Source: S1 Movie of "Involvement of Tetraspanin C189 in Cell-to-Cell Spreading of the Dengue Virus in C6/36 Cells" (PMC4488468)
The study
The authors use cultured C6/36 mosquito cells (Aedes albopictus) to ask how dengue virus gets from one cell to another, and whether C189, a tetraspanin (membrane protein), has a role.

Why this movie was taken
To watch C189 in live donor and recipient cells cultured together. Donor cells express C189 fused to eGFP (green); recipient cells were prepared to express RFP, but no red is evident in the two frames checked. The paper calls the thin extensions of donor cells filopodia. The virus itself has no live label. The methods describe uninfected co-cultures (30 h) imaged every 15 s on a multiphoton confocal microscope, and also dengue-infected donors; which one this is remains unsure. Single panel. The first frame shows green only and the last shows green over a grey transmitted-light image; the same sequence may be played twice, once in each style (inferred from frame count). Printed clock 0000 to 36:53, apparently min:s. Scale bar 5 µm.

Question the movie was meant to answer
How do the donor cell and its C189-eGFP signal behave over time in relation to neighbouring cells?

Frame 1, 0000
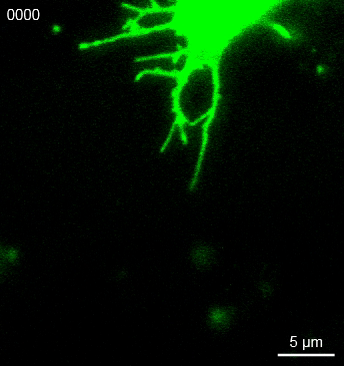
A C6/36 mosquito cell expressing C189-eGFP is probing its surroundings with filopodia, thin extensions of plasma membrane that are normally supported by bundled actin. Filopodia generally lengthen as actin assembles at their tips and shorten when assembly slows and the bundle is drawn back, so a cell can sample nearby substrate and neighbours within minutes. C189 is a tetraspanin, a protein that crosses the membrane four times; in other cells, tetraspanins cluster partner proteins and take part in adhesion, vesicle trafficking and membrane fusion. The experiment asks whether donor extensions reach a neighbour and whether C189 moves with them or passes across. The virus carries no label, so the movie can report only on C189 and the membrane bearing it.

At the start, C189-eGFP fills the filopodia to their tips, as expected for a membrane protein; the cell body is saturated, hiding any internal pools. The extensions are several micrometres long, some branched, and two thick processes joined by a fine bridge enclose a gap. The longest reaches toward a region where recipients may lie, but they are invisible here. Faint spots away from the donor could be shed membrane, vesicles inside unseen neighbours, or autofluorescence; one frame cannot distinguish these.

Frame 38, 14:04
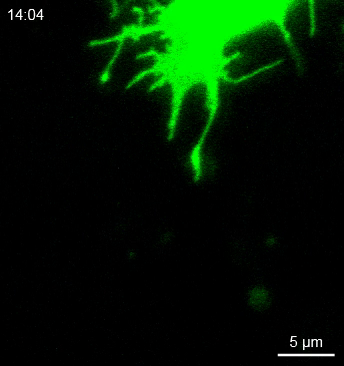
The donor cell remodels its protrusions continually, but its longest filopodium gains no lasting reach. That filopodium shortens by about 2 µm by 02:16, then grows 3–4 µm to its farthest point between 04:10 and 04:56, forking as it does so. By 05:42 it has drawn back about 2 µm, and it stays kinked for several minutes. Actin assembly followed by retraction would explain the excursion; kinking could mean the shaft buckled while its tip was held, or that one branch replaced another. From 11:24 a C189-rich swelling forms along the shaft. It travels about 3 µm outward by 12:33, half of that within 23 s, then stays near the tip with a thin shaft behind it. This suggests outward movement of membrane or C189-bearing vesicles at several µm/min, though a membrane bulge slipping along the actin core would look similar.

The cell body spreads into the base of the former gap, and the fine bridge, rearranged more than once, is gone. Elsewhere, a new filopodium grows out, acquires a bulbous tip and partly retracts.

The faint spots change position, making fixed debris less likely. One nears the long filopodium and leaves a haze beside its swelling, but contact or transfer is not established.

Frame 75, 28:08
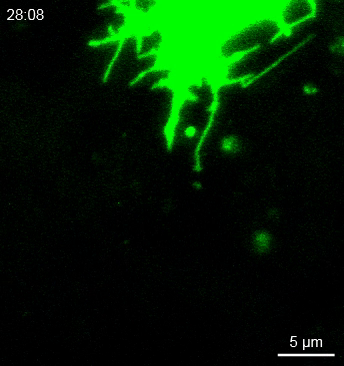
The donor cell appears to release a C189-rich body about 1 µm across from its longest filopodium. The swelling near the tip rounds up by 18:38 and bulges from one side of the shaft at 21:17. Between 22:03 and 22:49 it slides about 1.5 µm back toward the donor, leaving a thin labelled stretch of filopodium beyond it. By 25:29 it sits beside the shaft, and by 26:14 a gap separates them while the shaft remains intact. It then stays between the two long filopodia, moving less than 1 µm up to 28:08. This suggests a membrane bulge that pinched off, or a vesicle attached outside the filopodium that slid along it and came loose. A thin tether or a link outside the focal plane could still hold it.

The body is not moving to a visible recipient, so this is at most release, not transfer. The earlier haze moves away as a separate spot, which weakens the idea that it joined the swelling. That spot and another about 10 µm from it brighten two- to fourfold together between 22:26 and 23:12, so a change of focus or detection is more likely than delivery to either.

The long filopodium loses about 1 µm of reach, while a lateral one extends by roughly 3 µm, so the donor keeps probing.

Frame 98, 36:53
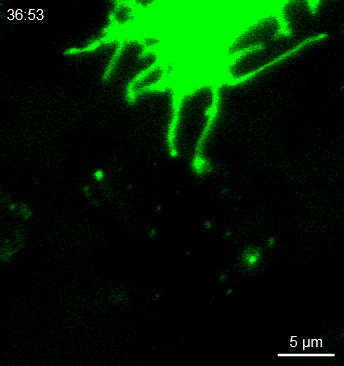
A diffuse fluorescent spot drifts across the donor's two long filopodia and probably belongs to something larger moving past. It reaches the longest filopodium by 29:40, lingers between the two, then settles around the tip by 35:22 and looks brighter at 36:53. A second spot about 10 µm away follows the same course, toward the donor until about 32:19 and back afterwards, as two granules in one unseen cell would. Overlap in depth could therefore explain the bright tip as well as adhesion could; neither capture nor uptake is shown.

The round C189-bearing body stays between the filopodia until 28:54, then moves roughly 2–7 µm per frame interval of 23 s and leaves view by 31:56. This fits Brownian motion in the medium, making a lasting tether unlikely. From 33:28 a similar body, probably the same one, moves steadily inward from the edge where it was lost, covering about 9 µm by 36:30, nearly 3 µm/min. Free diffusion would not hold one direction for so long, so something probably carries it.

The donor keeps probing: the thick process thins, one side filopodium gains about 2 µm, and two others meet at their tips. The longest holds its reach to within about 0.5 µm. More faint spots appear, but without visible recipients, C189 transfer remains undemonstrated.

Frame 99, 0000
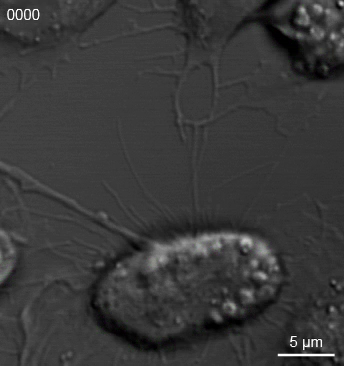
The movie has returned to its start in transmitted light, where contrast comes from cell shape and density, so nothing here follows from 36:53. The donor cell turns out to have a close neighbour: a rounded, granule-rich cell body about 10 µm beyond the bridge that joins the donor's two thick processes. The neighbour sends up its own fine filopodia, so probing is mutual. One thin, straight process spans the space between that bridge and the neighbour, suggesting that the cells may already be linked. At this clock time the C189-rich filopodium lies beside that process, converges with it and ends about 3 µm short of the neighbour, while the spanning process carries no clear label of its own. The neighbour is therefore its more likely owner, though the donor could make processes poor in C189. Touching, fusion and simple overlap look alike here.

The longest donor filopodium thus does point toward a cell, and several late faint spots would fall over its body if it stays put. They could be material on or inside the neighbour, or its autofluorescent granules, and not only particles drifting in medium. Without RFP, its identity as a recipient remains unconfirmed.

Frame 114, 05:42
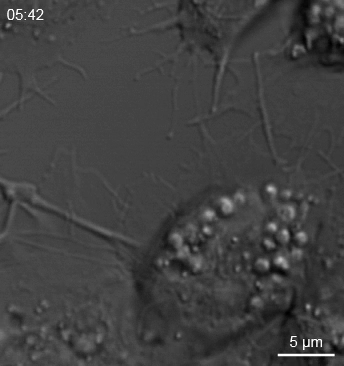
The neighbouring cell is crawling and spreading, closing on the donor mostly by its own movement. Its near edge advances about 4 µm, its body shifts sideways, and its dark rim weakens as refractile granules, probably lipid droplets or vacuoles, spread apart. This suggests flattening onto the substrate, though a focus change may contribute. A swelling on the thick process at its flank runs nearly 4 µm outward in 45 s and about twice that by 01:08, and a similar one sits closer to the cell again by 02:16. That is probably membrane or vesicle cargo moving along the process.

The straight link to the donor is short-lived and is not the donor's labelled filopodium. At 01:08–02:39 two fine strands without detectable C189-eGFP flank that filopodium, so they are probably the neighbour's. One stays straight until 03:02, kinks by 03:48 as the neighbour advances along it, and no longer spans the gap by 04:33. Meanwhile the C189-rich filopodium reaches the neighbour's edge at 04:10–04:56, then draws back about 2 µm by 05:42. The donor's bridge opens by 05:42. Another process, about 10 µm long, sweeps sideways into the gap after 03:48; its owner is unclear.

The neighbour does not stay put, so faint C189-eGFP spots must be matched to its position at each time. C189 transfer remains unproven.

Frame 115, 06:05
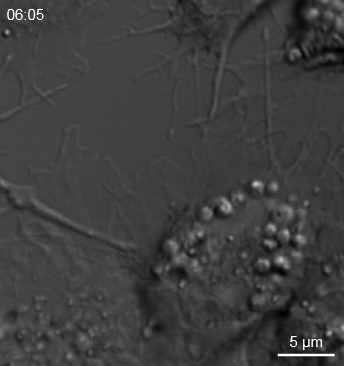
The neighbour's filopodia keep moving over these 23 s, while its body pauses in its advance on the donor. Its granules rearrange rather than drift together: two at the leading edge move about 1.3 µm sideways and those at the flank shift outward by less, but the opposite cluster stays almost fixed. Local cytoplasmic flow or motor-driven transport would produce this, whereas whole-cell movement would not. Granules sharpen in several cells at once, so part of the fading dark rim is probably refocusing rather than flattening.

The long process in the gap straightens, its free end now nearly 3 µm farther from the neighbour. It was only slightly bent at 05:42, so straightening alone cannot supply that reach; it probably extended, or an upper part came into focus. Its other end meets branched filopodia just beyond the neighbour's edge, making the neighbour its more likely owner.

A fine strand, already visible at 05:42, still runs from the donor's side toward the other rounded, granular cell, but contact cannot be told from overlap.

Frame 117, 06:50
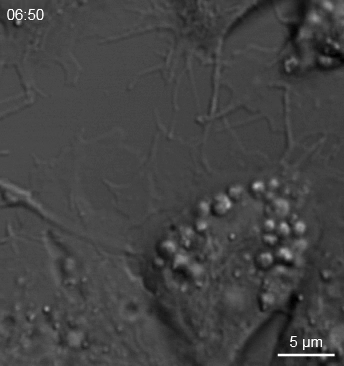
The neighbouring cell draws its long probe back from the donor, while its granules on the donor-facing side hold their place. The process loses about 2 µm of reach by 06:27, then more than 3 µm in the next 23 s, ending with a hooked tip and shifted sideways. It collapses toward the neighbour's branched filopodia, which strengthens the case that the neighbour owns it. Actin disassembly with rearward flow would explain part of this, and the hook suggests buckling or a caught tip; at nearly 10 µm/min in the second step, tilting out of focus probably exaggerates the loss.

The neighbour's cytoplasm also opens out on the side away from the donor, where the curved fold fades and a broad, tapering region appears. This probably reflects spreading or a relaxing membrane fold, not forward crawling. The thick process at its flank thins distally, perhaps as cytoplasm or membrane drains back or its shaft flattens.

The donor's fine strand toward the other granular cell persists at 06:27 but no longer clearly reaches it by 06:50, so any link there was also brief.

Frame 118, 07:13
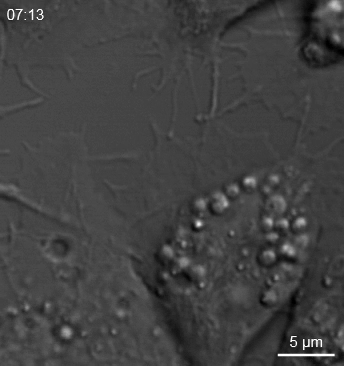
The neighbouring cell's probe stops its fast retraction and swings instead: its free end moves about 2 µm away from the donor's filopodia and loses its hook, with little further shortening. A freed or relaxing actin shaft, pivoting near its base, would do this. The neighbour's body holds its place, its edge granules shifting less than 1 µm.

The thick process at the neighbour's flank fades over its last 5 µm or so before that cell, perhaps withdrawing or flattening. The other granular cell also pulls its donor-facing edge back by about 2 µm, leaving the donor's filopodia short of it.

The donor still probes. One filopodium now ends in a bulb about 2 µm farther out, though an existing segment may have come into focus. In the flank cell, a membrane fold gives way to a ring about 2 µm wide, possibly a ruffle closing into a fluid-filled macropinosome, or a vacuole entering focus.

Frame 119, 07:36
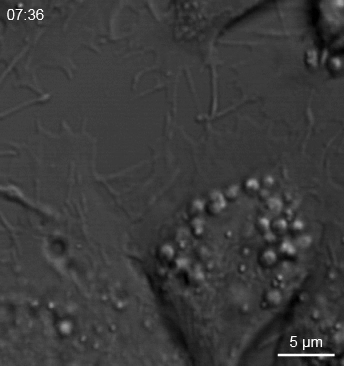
The other granular cell keeps withdrawing its thick edge from the donor. Its dark margin recedes by roughly 2 µm, leaving two rounded bodies where one dark-rimmed lobe sat. These could be granules or vacuoles in a thinned margin, or membrane blebs; nothing shows that they have been released.

The neighbour stays put. Its granules still ring a clear centre, possibly the nucleus, and mostly shift less than 1 µm, suggesting local jostling rather than crawling. The process I took as its probe now probably forms one arm of a bent, branched structure about 2 µm nearer that cell, consistent with continued swinging or retraction.

The donor's long filopodium holds its length while its side branch swings about 1 µm, and many curved filopodia beyond look sharper, probably from refocusing as much as growth. In the flank cell, the ring persists at the same size, favouring an enclosed vacuole or macropinosome over a passing ruffle.

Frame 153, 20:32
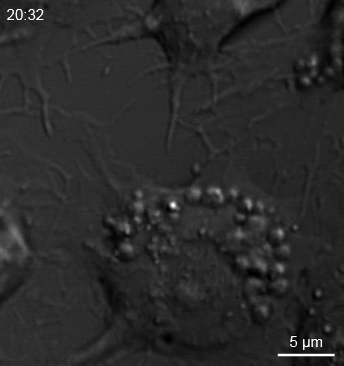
The neighbouring cell reaches toward the donor, meets its longest filopodium, then pulls back while probably still attached to it. By 14:04 its granule-rich front has advanced 2–3 µm to a peak whose filopodia meet the donor's. By 16:21 the front is retreating and curves inward between two anchors, as an edge under contractile tension would. One anchor is the neighbour's own lateral process; the other is the tip of the donor's longest filopodium. From 18:38 a bead stands out just outside the neighbour. It coincides with the C189-rich swelling at that tip at the same clock times, so it is the donor's. The neighbour's margin still rises toward this bead at 20:32, suggesting that adhesion outlasts the retreat. A second fine strand, without clear label, joins the bead from the donor's thicker filopodium; it looks straight at 18:15 but kinked by 20:32, so it has probably lost tension.

The flank cell first extends a tapering protrusion, then withdraws quickly between 09:53 and 11:47, taking its ring from view. The neighbour then broadens into the vacated space, its narrow rear opening out. By 18:38 round, granule-sized bodies stand several micrometres clear of the other granular cell.

A round outline about 8 µm wide, with a probable nucleolus, now marks the neighbour's nucleus behind the granules, so the clear centre noted earlier was at least partly cytoplasm.

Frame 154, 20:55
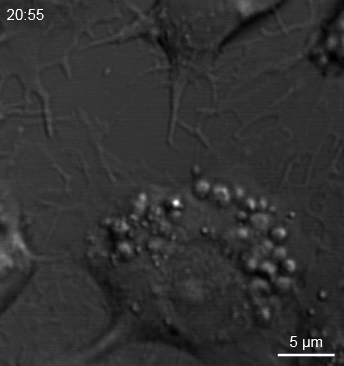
The donor's longest filopodium keeps its place at the neighbour's edge while an accessory strand beside it is lost from view. The kinked strand that ran from the donor's thicker filopodium to the bead at 20:32 no longer reaches it at 20:55, leaving a gap of roughly 2 µm; it may have slipped, withdrawn or left focus. The bead barely moves, because it is the C189-rich swelling at the tip of the longest filopodium, whose labelled shaft still runs unbroken from the donor to it with unchanged reach. The main connection to the donor's own tip therefore has not failed, although adhesion between that tip and the neighbour cannot be read directly.

The neighbour's retreat pauses here: a large granule at its front moves about 1 µm toward the bead and now lies almost against it, while one deeper inside barely shifts. Cytoplasm probably flows locally into a relaxing edge.

The other granular cell draws its margin back by 1–2 µm, and the donor's rounded swelling at the base of a side process flattens or leaves focus.

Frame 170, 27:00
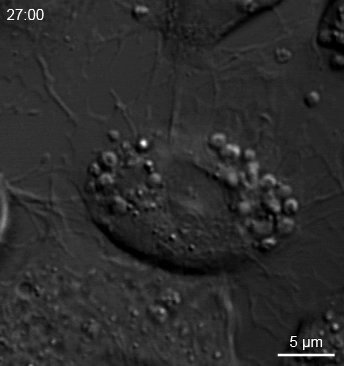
The neighbouring cell crawls several micrometres toward the donor, and its front slides over or under the donor's longest filopodium. Its granule-rich front advances about 4 µm, nearly all by 23:12, while the nucleus and rear keep coming; the nucleolus ends about 7 µm closer. Front first and rear later suggests actin-driven protrusion followed by myosin contraction and release of rear adhesions. The tail has become a smooth, thick edge, and another thin, granular cell spreads into the space behind.

The longest filopodium draws in by only about 1 µm, and its labelled tip then keeps its position, so by 27:00 the neighbour's clear margin lies 3–4 µm beyond it. The filopodium plain in transmitted light is the donor's shorter, thicker one; it too keeps its reach, and its tip has lain at or near the margin since about 25:06. These overlaps last longer than those of the thin strands, though adhesion, overlap in depth and C189 transfer remain indistinguishable.

Round bodies about 1 µm wide, loose from the other granular cell, continue to shift by several micrometres, and some carry fluorescence. They may be shed blebs or vesicles, though whether thin cytoplasm holds them is unclear.

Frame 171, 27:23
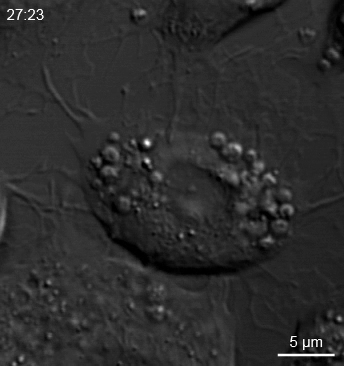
The neighbouring cell pauses. Its nucleolus, granule clusters and rear edge all hold position to within about 0.5 µm, so the catch-up of rear and nucleus seen by 27:00 has stopped, at least briefly. The donor's shorter, thicker filopodium still ends at that cell's clear margin, and the longest still overlaps it by 3–4 µm, which extends the association but does not show adhesion or C189 transfer.

The neighbour's rear outline changes from a smooth curve to straighter segments meeting at a notch, as cortical tension between adhesions could produce. A rounded, smooth area about 3 µm wide appears just behind it, perhaps a bleb or ruffle, or bare substrate exposed between the two cells. Inside, two small granules draw closer together, one probably moving about 1.4 µm toward the nucleus, by transport or diffusion.

At the front, a beaded filopodium swings upright and its thin lower part disappears, probably through detachment or retraction.

The loose round bodies shift by roughly 3 µm, apparently back toward the other granular cell. This weakens the idea that thin cytoplasm holds them and favours free particles, but their source remains unknown.

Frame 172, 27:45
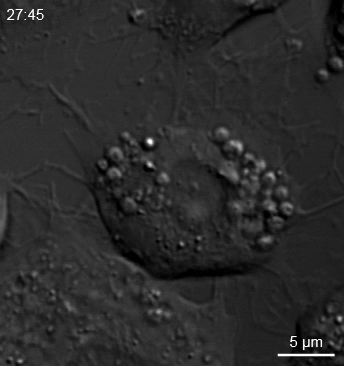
The neighbouring cell still pauses rather than crawls, while its cortex changes shape. Its donor-side granules and nucleolus shift by only about 0.5 µm, but one flank draws in by a similar amount. The rear bulges out by roughly 0.5 µm and the notch gives way to a blunt corner, as redistributed cortical tension could produce. The two paired granules inside now appear farther apart (about 1.6 µm versus 1 µm), so the earlier approach looks more like random jostling than directed transport.

Both donor filopodia keep their overlap with the neighbour. The end of the thicker one becomes hard to see in transmitted light and looks broader there, but C189-eGFP at the same clock time shows its tip and that of the longest filopodium unmoved, so the fading is loss of contrast, not retraction. The thick process at the neighbour's flank loses nearly 2 µm from its free end and thins, suggesting retraction or bending.

The smooth area behind the neighbour enlarges and looks like bare substrate, so it is probably a gap edged by the thin cell's concave margin, not a bleb.

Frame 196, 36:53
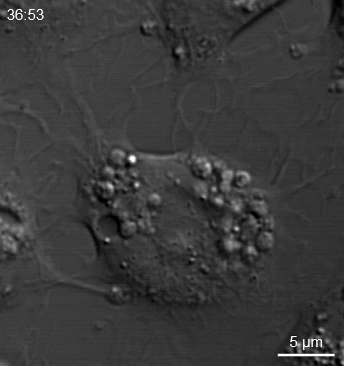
The neighbouring cell reverses, pulling back from the donor after a closer overlap. Its margin first advances about 2 µm more, to its limit near 31:11, and a strand, the donor's thicker filopodium, spans to it by 30:48. By 32:19 the edge hangs as a concave arc between this filopodium and a second, thin strand about 3 µm to its side. The edge peaks at the thin strand, which carries no detectable C189-eGFP, implying tension there. The front has receded about 4 µm from its limit by 36:53, arching between its granule clusters, probably along a contractile actin cable. The nucleolus moves back similarly, while the former rear loses its thick dark edge and spreads with fine filopodia, so polarity has probably switched.

The thin cell behind withdraws between 29:17 and 32:19, leaving bare substrate. This supports a gap rather than a veil, and may have freed space for spreading.

At the flank, a looped process at 31:34–32:19 precedes a round, clear space about 2.8 µm wide at 33:51, which shrinks to about 2 µm: a macropinosome, vacuole or closing membrane gap. A third cell's process now ends in a bead beside the neighbour. C189 transfer remains unproven.

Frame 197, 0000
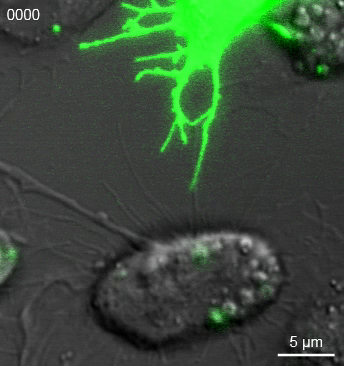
The movie restarts at its beginning, now with C189-eGFP laid over the cells, so nothing here follows from 36:53. The donor's C189-rich filopodium extends about 6 µm beyond the bridge and ends about 3 µm short of the neighbour. The thin strand that does reach the neighbour runs beside it, starting from the bridge, and converges with it only near the labelled tip; it shows no C189-eGFP of its own. The neighbour's other filopodia are equally unlabelled, so the strand is probably one of them reaching to the donor's processes, and the two cells' filopodia run side by side, possibly touching near the labelled tip. A donor process too poor in C189 to register cannot be excluded.

C189-eGFP-channel spots already lie over the neighbour, including a bright one at its far edge, and over other cells, so several are on or inside cells. They could reflect transfer during earlier co-culture, uptake of shed vesicles, weak expression or autofluorescence, though many granules lack signal. Because they precede the contacts followed here, their presence alone cannot show transfer during the movie.

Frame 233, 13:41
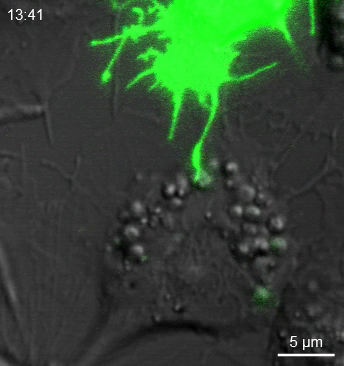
The neighbouring cell brings its own fluorescent granule to the donor's filopodium, so the signal there is not evidence of transfer. That spot was already near the neighbour's front at 0000 and rides forward about 6.5 µm with it, coming within about 1 µm of the filopodial tip by 11:24 and overlapping it by 13:41. It is bright by 04:33, before this meeting, and does not brighten on arrival. The haze beside the filopodial swelling is therefore this granule; the spot at the neighbour's rear also travels with its cell.

The donor filopodium samples the neighbour too: it shortens by 02:16, extends 3–4 µm to reach its edge with a forked end by 04:33, then draws back about 2 µm by 05:42. Its C189-rich swelling moves about 3 µm toward the contact between 11:24 and 12:33, suggesting membrane or vesicle flow outward. Its signal overlaps the granule by 13:41, but no C189 visibly leaves the tip, and overlap in depth remains possible.

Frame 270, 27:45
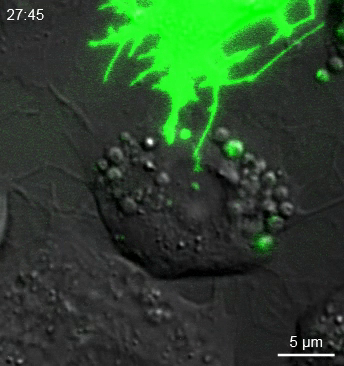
The donor filopodium loses its C189-rich swelling beside the neighbouring cell, but the neighbour is not seen to take it. The swelling stays at the tip while the neighbour retreats between 16:21 and 20:32, carrying its own fluorescent granule 2–3 µm away. This separates the two objects, although the neighbour's margin still rises toward the swelling, so the contact itself probably held. As the front starts back, between 22:03 and 22:49, the swelling slides about 1.5 µm up the shaft. By 25:29 it lies as a round body beside an intact shaft, then shifts about 1.5 µm toward the donor. Membrane scission or detachment of a bound vesicle could explain this; a tether may remain.

A small spot lies about 1.4 µm beyond the tip at 27:45, but a similar spot deeper inside the neighbour at 25:29 argues against assuming that the tip released it. The neighbour's front and rear granules, about 10 µm apart, both brighten two- to fourfold between 22:26 and 23:12, so refocusing or a detection change explains this better than C189 uptake at the filopodium.

The neighbour's front advances past the steady labelled tip, which overlaps its clear margin by 3–4 µm at 27:45.

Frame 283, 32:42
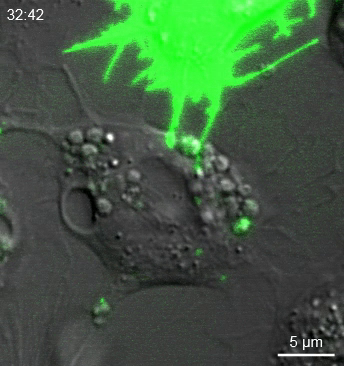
The neighbouring cell carries its own fluorescent granule under or over the donor's filopodia as it changes shape. Its two granule clusters shift about 3 µm sideways, and the granule lies between the filopodia by 30:25, so the signal held there is the neighbour's and shows neither capture nor transfer. The C189-rich tip of the longest filopodium scarcely moves while the granule and its cluster sweep past, suggesting overlap or loose contact rather than firm attachment there.

The donor's shorter, thicker filopodium also overlaps the neighbour: the margin crosses its shaft, with 3–4 µm of it lying over or under the cell at 30:25 and under 2 µm at 32:42, as the edge slips back along it. The edge instead peaks at a separate strand without detectable C189-eGFP, about 3 µm to the side, so the clearest sign of pulling is not at a labelled filopodium.

A round C189-bearing body, probably the one that came loose earlier, moves past the thick filopodium after 28:54 in steps of several micrometres and reaches the neighbour's far granule cluster by 30:48, favouring a free particle. By 31:34 it lies about 6.5 µm farther out, on the line of that cell's long process.

Meanwhile the thin cell withdraws, and a loop at the neighbour's flank at 31:34–31:56 becomes a ring about 3 µm across by 32:42, consistent with membrane closing around fluid or a gap.

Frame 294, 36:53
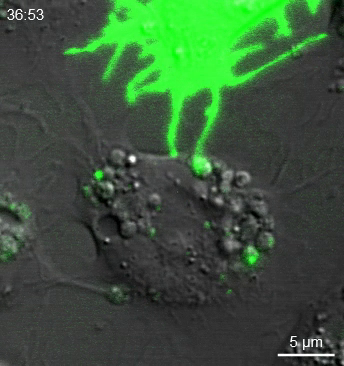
The neighbouring cell retreats more than 2 µm from the donor while both filopodia still end at or over it. Its margin slips back along the shorter filopodium, cutting their overlap from under 2 µm to almost nothing by 35:22–36:07. Only then do margin and tip move together, the filopodium thinning and lengthening by about 0.5 µm by 36:53, as an adhesion under tension would make it; continued actin growth could look similar. The longest filopodium ends over the neighbour's own fluorescent granule, which arrived by 34:13 and looks brighter and more even. C189 delivery could do that, but so could overlap with the saturated tip or better focus.

A bright body, possibly the one that came loose earlier, is carried about 9 µm inward between 33:28 and 36:30, at nearly 3 µm/min. It sits at the free end of the neighbour's long process, and the two move in together as the process shortens, reaching that cell's granule cluster by 36:53. It therefore probably rode stuck to a retracting process, much as virus particles travel along HeLa-cell protrusions at about 2 µm/min with retrograde actin flow (PMC2518865). Neither uptake nor its donor origin is shown.

The flank ring shrinks to about 2 µm, consistent with closure or fluid loss.

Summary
The donor C6/36 cell extends C189-eGFP-bearing filopodia, which probably turn over through actin assembly and retraction. They branch, bend and shorten within minutes. Apart from one 3–4 µm excursion to the neighbour's edge at 04:10–04:56, its longest filopodium gains no reach, so the gap closes mainly because a granule-rich, motile neighbour crawls toward it. Fine strands without detectable C189-eGFP, probably the neighbour's, also bridge the gap at first. The neighbour's front meets the longest filopodium between 11:24 and 14:04. It retreats by 20:32 with its margin still drawn toward the filopodial tip, then returns by 23:12 and slides 3–4 µm past that tip. After about 31:11 it pulls back, its edge arching inward, yet two donor filopodia still end at or over it at 36:53.

C189 also moves within the donor. A swelling travels about 3 µm outward along the longest filopodium (11:24–12:33), slides 1.5 µm back (22:03–22:49), and stands clear of the shaft as a round body by 26:14, through scission or detachment. The neighbour carries fluorescent granules from 0000, before these contacts.

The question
The movie answers partly. It shows clearly that C189-eGFP occupies the donor's filopodia to their tips (0000) and that these repeatedly reach or overlap the neighbour; the overlay shows this best at 04:33, 13:41, 27:45 and 36:53. It does not show C189 passing across. The main candidate, a bright granule at the longest filopodium's tip at 36:53, was in the neighbour from the start and travels with it. Its earlier brightening (22:26–23:12) was shared by a granule about 10 µm away, which points to focus or detection; its final brightening could be delivery or overlap with a saturated tip. Adhesion is likely at times but not proven: the margin often slips along the labelled shafts, and its sharpest peak (32:19–32:42) is at an unlabelled strand. Without visible RFP or labelled virus, neither the neighbour's identity as a recipient nor viral spread can be judged.

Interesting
First, a bright body is carried about 9 µm inward at the free end of the neighbour's retracting process (33:28–36:30), at nearly 3 µm/min, within the range reported for actin retrograde flow and for virus particles on cell protrusions (PMC2518865). This is a possible route for capturing vesicles or virus. Confidence is fairly high for carriage by the process, low for donor origin. Photoconvertible C189 in the donor, labelled actin in the neighbour and myosin inhibition would test both.

Second, the neighbour reverses after its deepest overlap (about 31:11–36:53): its front arches inward and its former rear spreads. This could be contact-induced repolarisation or spontaneous turning. The reversal is fairly certain, its cause is not. Compare turning with and without contact, or cut the strands by laser.

Third, C189 gathers in a swelling that moves tipward and later separates as a body about 1 µm across. This could be vesicle budding, or loss of an attached vesicle. In other cells, tetraspanins gather on swellings of retraction fibres and stabilise them as migrasomes (PMC9950420), which is a possible parallel, not shown here. Detachment is likely, scission uncertain. Fast three-dimensional imaging with a second membrane marker, followed by correlative electron microscopy, could distinguish them.

